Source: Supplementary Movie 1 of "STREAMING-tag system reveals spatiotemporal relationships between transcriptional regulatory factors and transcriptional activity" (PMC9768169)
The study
The authors built a tag, inserted near the start of a gene, that marks both the gene's position in the nucleus and its nascent RNA in living mouse embryonic stem cells. It carries TetO DNA repeats (bound by TetR) and MS2 repeats (their RNA is bound by MCP), and is spliced out of the mature RNA.

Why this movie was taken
It is part of testing the tag for tracking a gene locus. The cells (NSt-NLS-SNAP) carry the tag in one Nanog allele. Four panels show the same field: MCP-RFP (magenta; a spot reports nascent tagged RNA), mTetR-mNG (green; a weaker-binding TetR mutant, a spot reports the tagged locus), NLS-SNAPtag stained with SNAP-Cell 647-SiR (blue; fills the nucleus and is used to find its centre) and the merge. Unbound MCP and mTetR also give diffuse nuclear signal. Frames are maximum intensity projections (46 planes over 9 µm by the methods), 15 s apart; the printed clock runs from 00:00:15 to 00:07:15. Scale bar 5 µm.

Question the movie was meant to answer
How does the tagged locus move within the nucleus over minutes, and does its movement relate to whether the gene is being transcribed?

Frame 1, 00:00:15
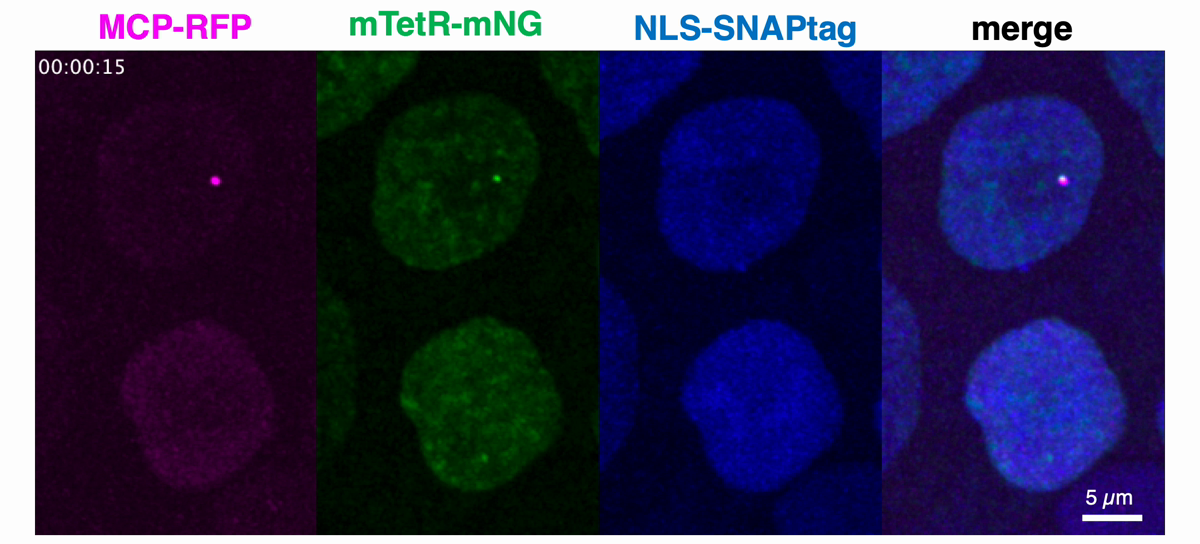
Each mouse embryonic stem cell here carries one tagged copy of Nanog, a pluripotency gene that is known from other work to be transcribed in bursts separated by silent periods. mTetR binds the TetO repeats and marks the locus whether or not the gene is active. When RNA polymerase II transcribes the tag, MCP gathers on the MS2 stem-loops of the nascent RNA. Because the tag is spliced out, an MCP spot should report RNA still at or near the gene. The untagged allele is invisible. Chromatin tethers and crowds the locus, so it should jiggle within a confined region; NLS-SNAPtag provides a nuclear centre against which to separate that motion from drift of the whole nucleus.

The two central nuclei start in different states. In the upper one, Nanog is being transcribed: a strong MCP spot lies on the mTetR spot, with a slight offset that could reflect RNA extending from the gene or imperfect channel registration. In the lower one, the allele appears silent: a fainter mTetR focus near the nuclear edge in projection, probably the locus, has no MCP spot. MCP is available there, since its diffuse signal is stronger than in the upper nucleus. Both nuclei are intact and in interphase. One frame cannot yet show mobility.

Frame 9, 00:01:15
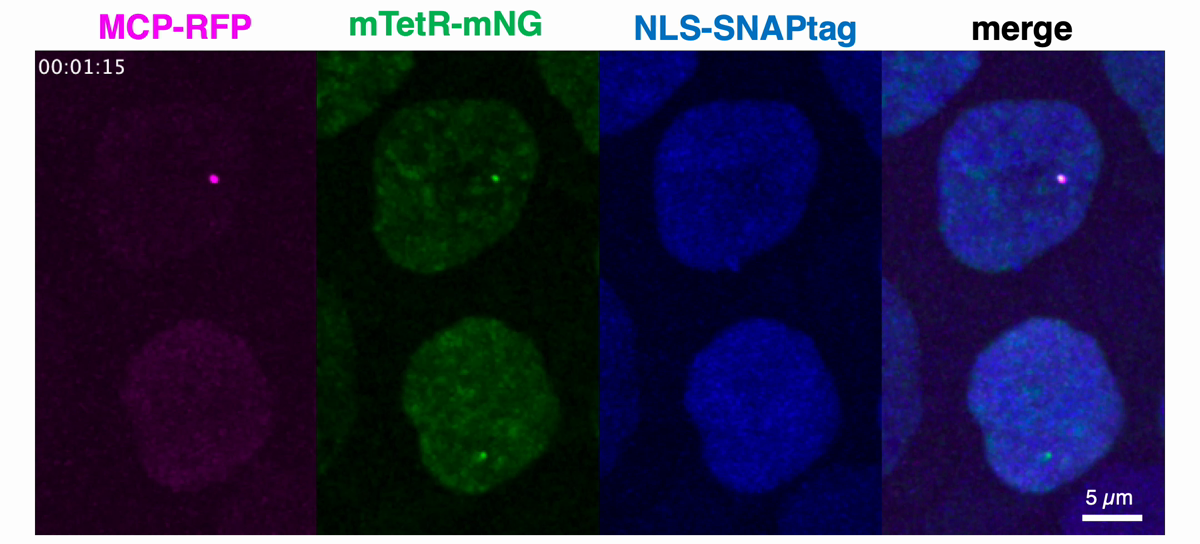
Neither Nanog allele switches state over this minute. In the upper nucleus, MCP stays concentrated at the mTetR-marked locus, so nascent tagged RNA is present throughout. Continued initiation could maintain it, but transcripts already made and not yet spliced or released could also last this long. In the lower nucleus, the mTetR focus keeps its place and stands out more clearly, still without an MCP spot. That persistence strengthens its identification as a silent locus. Its brightening is probably fluctuating mTetR occupancy or signal noise, since mTetR binds weakly.

Both loci shift by only about 0.1–0.2 µm in projection, as expected for chromatin held by its polymer connections and crowded surroundings. The nuclear outlines change by a similar amount, so these shifts cannot yet be assigned to the loci themselves, and no active–silent difference in mobility is evident. The MCP–mTetR offset in the upper nucleus has narrowed, so fixed channel misregistration alone is a less likely explanation; RNA–locus rearrangement or movement between exposures remains possible.

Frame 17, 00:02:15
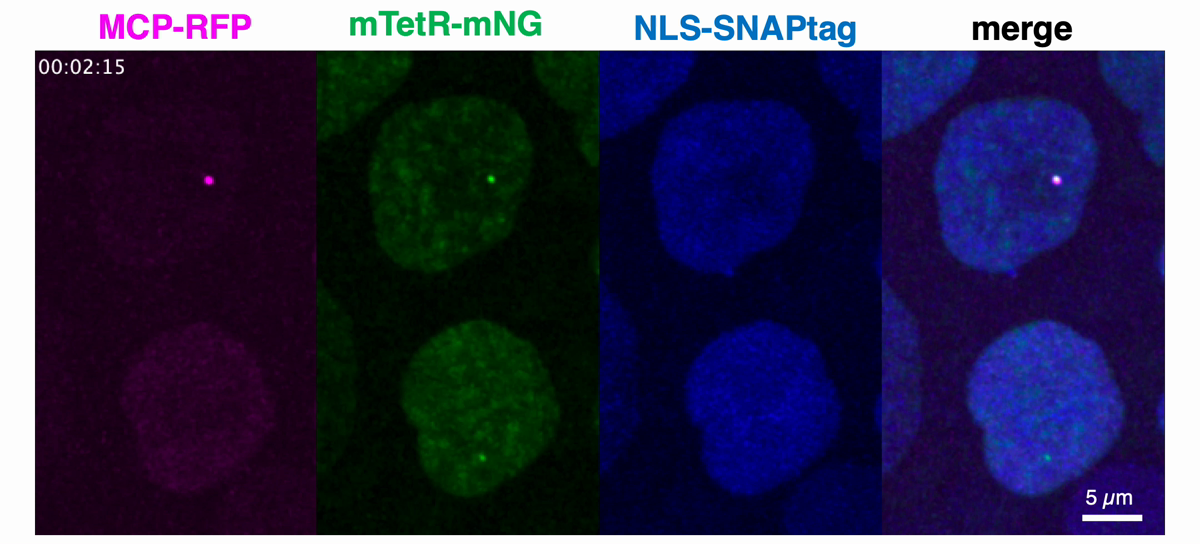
Nanog remains active in the upper nucleus and silent in the lower one. MCP stays concentrated at the upper locus for a second minute, so nascent RNA has been detected there for about two minutes. That could reflect repeated initiation within one burst, but it could also reflect slow removal of existing RNA. The silent allele keeps its mTetR focus without any MCP signal.

The active locus shifts inward by about 0.4 µm in projection, but its nucleus moves roughly 0.2 µm the same way. Much of this displacement is therefore carriage by the nucleus, leaving perhaps 0.1–0.2 µm for local chromatin motion. The silent locus moves only about 0.2 µm while its nucleus shifts by nearly as much in the same direction. Raw displacement would exaggerate the active–silent difference; after allowing for nuclear movement, both loci look similarly confined.

MCP crosses to the opposite side of mTetR at 00:01:45, returns to about 0.25 µm away 15 s later, and ends about 0.14 µm away, the separation it had at the start of the minute. A fixed misregistration cannot produce that reversal alone. RNA rearrangement or motion between exposures remains possible, since the locus itself steps about 0.1 µm every 15 s.

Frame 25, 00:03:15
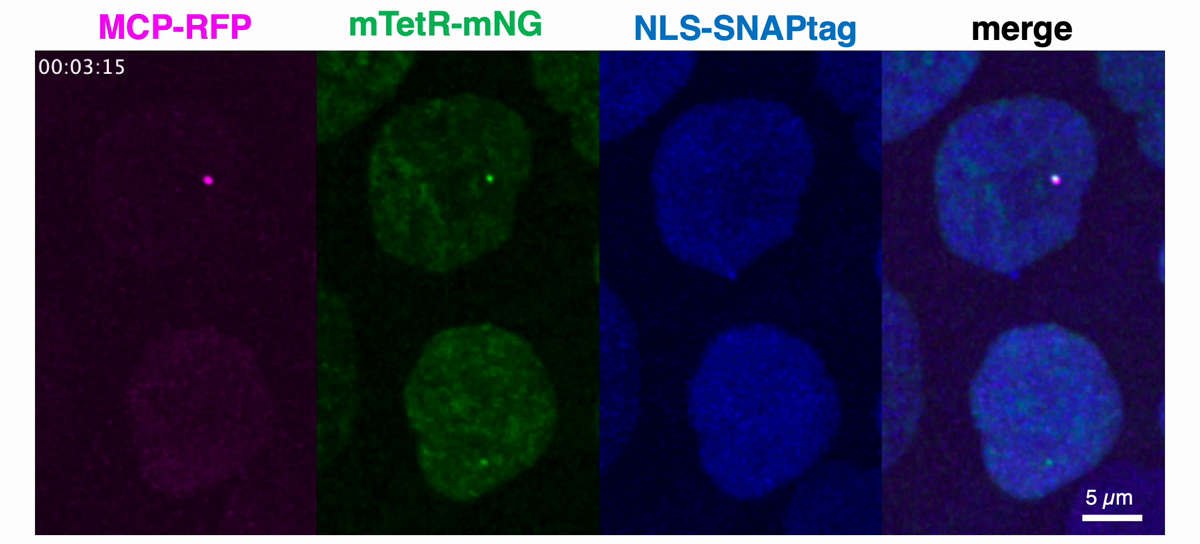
Neither Nanog allele switches state, so nascent RNA has now been detected at the active locus for about three minutes. Its MCP spot remains strong, which fits initiation roughly balancing RNA release, although slowly processed transcripts would look the same. The spot's peak is clipped by the display, so a gradual change in RNA amount would be hidden there. The silent locus still recruits no visible MCP.

The pattern of motion reverses from the previous minute. The active locus ends only about 0.1 µm from where it began, in a nucleus that barely moves, although the envelope beside it starts to bend inward. The silent locus travels about 0.4 µm toward its nearest edge; its nucleus drifts about 0.2–0.3 µm the same way, so roughly half of that is carriage and about 0.2 µm is local motion that brings the locus slightly nearer the envelope. Larger raw motion therefore does not track transcription here, and both loci remain confined.

MCP stays mostly on one side of mTetR this minute, so a constant registration error probably contributes part of the offset.

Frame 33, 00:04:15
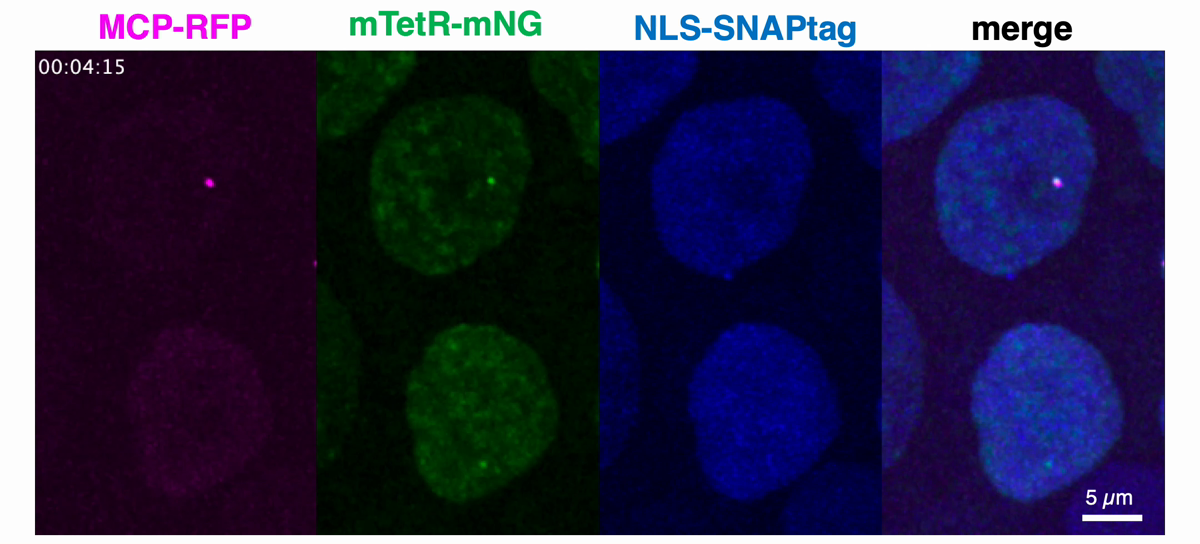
Both alleles keep their transcriptional states for a fourth minute: MCP stays concentrated at the active Nanog locus, and the silent locus recruits none. Either new initiation continues to replace released RNA or the existing RNA clears slowly.

The main event is in the upper nucleus itself. Its envelope folds inward beside the active locus, deepening from about 0.5 µm at 00:03:15 to 0.9–1 µm at 00:04:00, then springs back within one 15 s interval so that the edge is nearly smooth at 00:04:15. The small point at the far end also becomes blunter. Something outside, probably cytoskeletal force or pressure from cell contact, pushed on the envelope and then let go; the speed of the recovery suggests an elastic nucleus, although slight rotation could look similar in projection. The active locus moves only about 0.2 µm over the minute, yet its distance to the nearest edge drops from about 2.7 to 2.2 µm and recovers, largely because the envelope moves. This shows why distance to the edge is a poor measure of locus motion, and even the nuclear centre shifts somewhat as shape changes.

The silent locus makes a brief excursion of about 0.4 µm at 00:04:00 and returns, ending about 0.2 µm from where it began, as expected for a tethered locus. Confinement still looks similar in both states. MCP briefly overlaps mTetR, then returns to the same side, leaving both a registration error and real RNA–locus separation possible.

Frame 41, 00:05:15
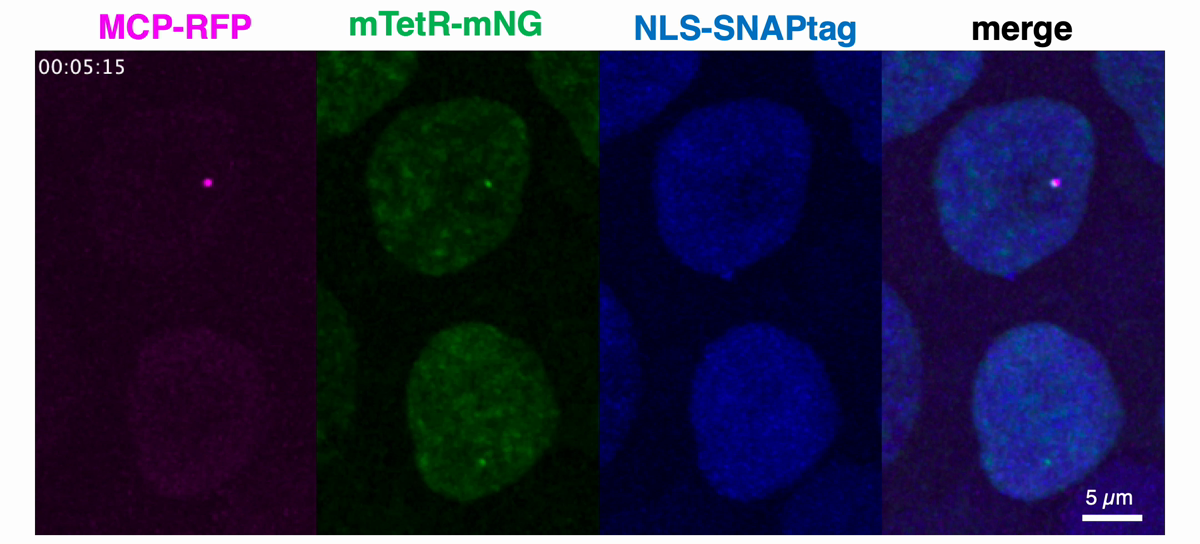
Nanog stays active in the upper nucleus and silent in the lower one for a fifth minute. MCP remains concentrated at the active locus without an abrupt loss. Estimated from the unclipped flanks of the spot, it has dimmed by about a quarter since the start, but diffuse MCP in the nuclei has fallen by nearly half, so bleaching can account for this and RNA supply and loss still look roughly balanced. mTetR keeps marking the silent locus with no detectable MCP.

The active locus ends about 0.35 µm from where it began by its mTetR signal, away from the nearby envelope, and the silent one about 0.2 µm away, in projection. The upper nucleus shifts only about 0.1 µm and not in the same direction, so roughly 0.3 µm may be local chromatin motion. The MCP spot moves less, about 0.15 µm, and mTetR is dim at the last exposure, which makes that size uncertain. The active locus now moves more than the silent one, the opposite of two minutes ago, so there is still no evident dependence on transcription.

MCP lies mainly on one side of mTetR until the end of the minute, when its direction swings by roughly a right angle as the mTetR signal moves past it. A constant registration error cannot explain that swing alone; RNA rearrangement, locus movement between exposures or noise could.

At the field margin, a neighbouring cell's paired MCP and mTetR signals vanish together. That locus probably left the imaged area, so this is not evidence of transcriptional shutoff.

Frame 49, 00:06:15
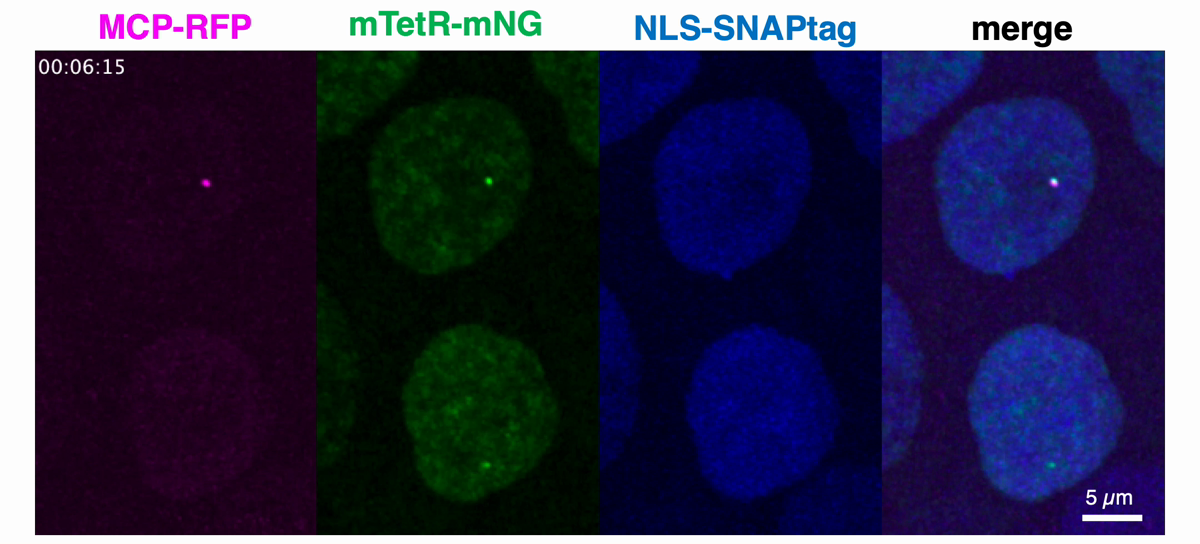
Nanog stays active in the upper nucleus and silent in the lower one for a sixth minute, and the silent locus makes the larger move. It shifts about 0.4 µm in projection, mostly along one direction, while the opposite nuclear edge moves slightly the other way. Simple drift of the nucleus cannot explain this displacement, but the nucleus also appears to turn or reshape by a few degrees. Because the locus sits near the edge, such a turn would carry it far; allowing for it leaves perhaps 0.15–0.2 µm of local chromatin motion, no more than in earlier minutes. The locus stays in the same peripheral neighbourhood, so it still looks confined. The active locus moves only about 0.2 µm in a nearly still nucleus. One minute from two cells cannot tie that difference to transcription.

MCP stays concentrated at the active locus, with no clear sign of shutoff. mTetR brightens there without a matching rise in MCP, probably through fluctuating occupancy. The MCP–mTetR offset again changes direction, from beside the locus to mostly below it, consistent with RNA rearrangement or motion between exposures.

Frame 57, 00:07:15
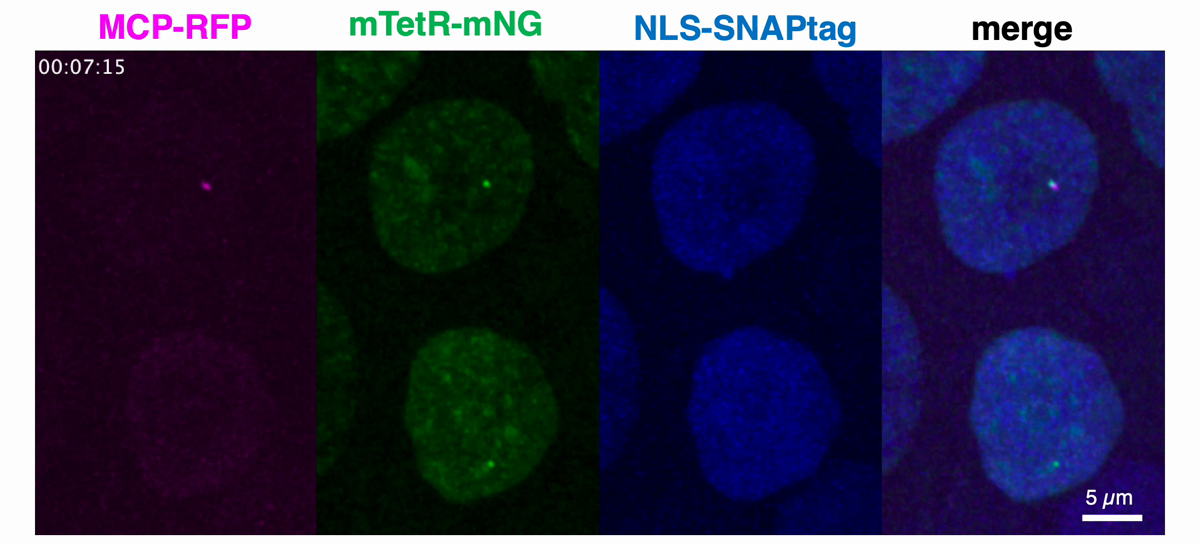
Nascent RNA at the active Nanog allele probably falls, the first abrupt change at this locus. MCP stays concentrated there, but between 00:06:45 and 00:07:00 its spot loses about 40% of its signal and stays at that level at the end, while mTetR still marks the gene at unchanged strength. Bleaching is unlikely to explain the step, because diffuse MCP in both nuclei fades gradually and does not drop then; loss of focus is unlikely because mTetR holds steady. Release or splicing of several transcripts without equal new initiation would explain it, but MCP remains well above background and two weaker exposures do not establish shutoff. As the spot weakens, MCP separates by about 0.4 µm to one side of mTetR, then lies diagonally from it; RNA rearrangement or departure is possible, as is movement between exposures.

The silent allele still shows no MCP spot. Its locus moves on by about 0.35 µm in the same direction as in the minute before, and the active one by about 0.3 µm, while both nuclear centres shift only about 0.1 µm. Both outlines also turn or reshape by a few degrees, which could account for most of the silent locus's move but leaves about 0.2 µm for the active one. Over seven minutes, both loci stay within small neighbourhoods, with no consistent link between transcription and mobility. Two cells in projection cannot exclude a modest effect; that needs many tracks corrected for nuclear motion and rotation, including alleles that switch state.

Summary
Each cell carries one tagged Nanog allele: mTetR marks the gene, MCP marks its nascent RNA, and NLS-SNAPtag outlines the nucleus. The upper cell's allele is already active at 00:00:15 and keeps an MCP spot to 00:07:15. Repeated initiation could maintain that spot, but so could slow splicing or release of existing RNA. The spot fades gradually to 00:06:45, by about 45% from its unclipped flanks; diffuse MCP fades at least as much, so bleaching can explain this. It then loses about 40% in one 15 s step by 00:07:00, when neither diffuse MCP nor mTetR at the locus drops. That step probably reflects loss of nascent RNA, though two exposures do not show shutoff. The lower cell's allele recruits no visible MCP at any time. Its mTetR focus persists, so the tag can locate a silent gene.

Both loci take small steps, about 0.1–0.2 µm per 15 s, probably because chromatin connections and crowding restrain them. Over seven minutes these add up to roughly 1 µm for the active locus and 0.8 µm for the silent one, in projection. The nuclei drift, turn and change shape too. Correction leaves about 0.5–0.7 µm of local motion for the active locus and 0.7–0.8 µm for the silent one, depending on how turning is treated.

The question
The movie answers the question partly. It shows that both loci stay in small nuclear neighbourhoods over minutes, as the first and last frames show. It also shows that nuclear motion must be subtracted: the active locus and its nucleus shift together between 00:00:15 and 00:02:15, and the silent locus and its nucleus between 00:02:15 and 00:04:15.

It does not settle whether transcription affects mobility. Which locus moves more changes from minute to minute, there is one allele per state, neither clearly switches, and depth is lost in projection. The silent locus's largest shift, about 0.7 µm between 00:05:15 and 00:07:15, falls to 0.2–0.3 µm if the nucleus turned by the 6–7° its outline suggests. At Sox2, active elements were reported to move in a more constrained way (PMC10462181), so a real effect is plausible. Many tracks corrected for drift and rotation, including switching alleles, are needed.

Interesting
First, MCP and mTetR change their relative position: nearly coincident at 00:01:00 and 00:03:30, side by side at 00:05:15, diagonal at 00:07:15. Their separation averages about 0.17 µm until 00:05:45 and about 0.33 µm afterwards. Nascent RNA may rearrange around the gene or leave it. I have low to moderate confidence, because the locus moves as far as this between exposures. Simultaneous two-colour imaging with beads and fixed-cell RNA/DNA FISH would test this.

Second, the upper nucleus folds inward beside the active locus to almost 1 µm between 00:03:15 and 00:04:00, then recovers within 15 s. The lower nucleus has a shallower indentation that is clear at 00:02:15 and largely smoothed by 00:05:15. Cytoskeletal or contact forces on the envelope may have risen and eased. The changes look real, but their cause is uncertain because rotation could mimic them. Three-dimensional imaging with lamin and actin labels, plus actin or myosin inhibition, would help.

Third, the active locus lies beside an area poor in mTetR and NLS-SNAPtag that persists through the movie. This may be a nucleolus, which could restrict the locus on one side. My confidence is low, since overlap in projection may mislead. A live nucleolar marker and three-dimensional distances in many active and silent cells would test it.

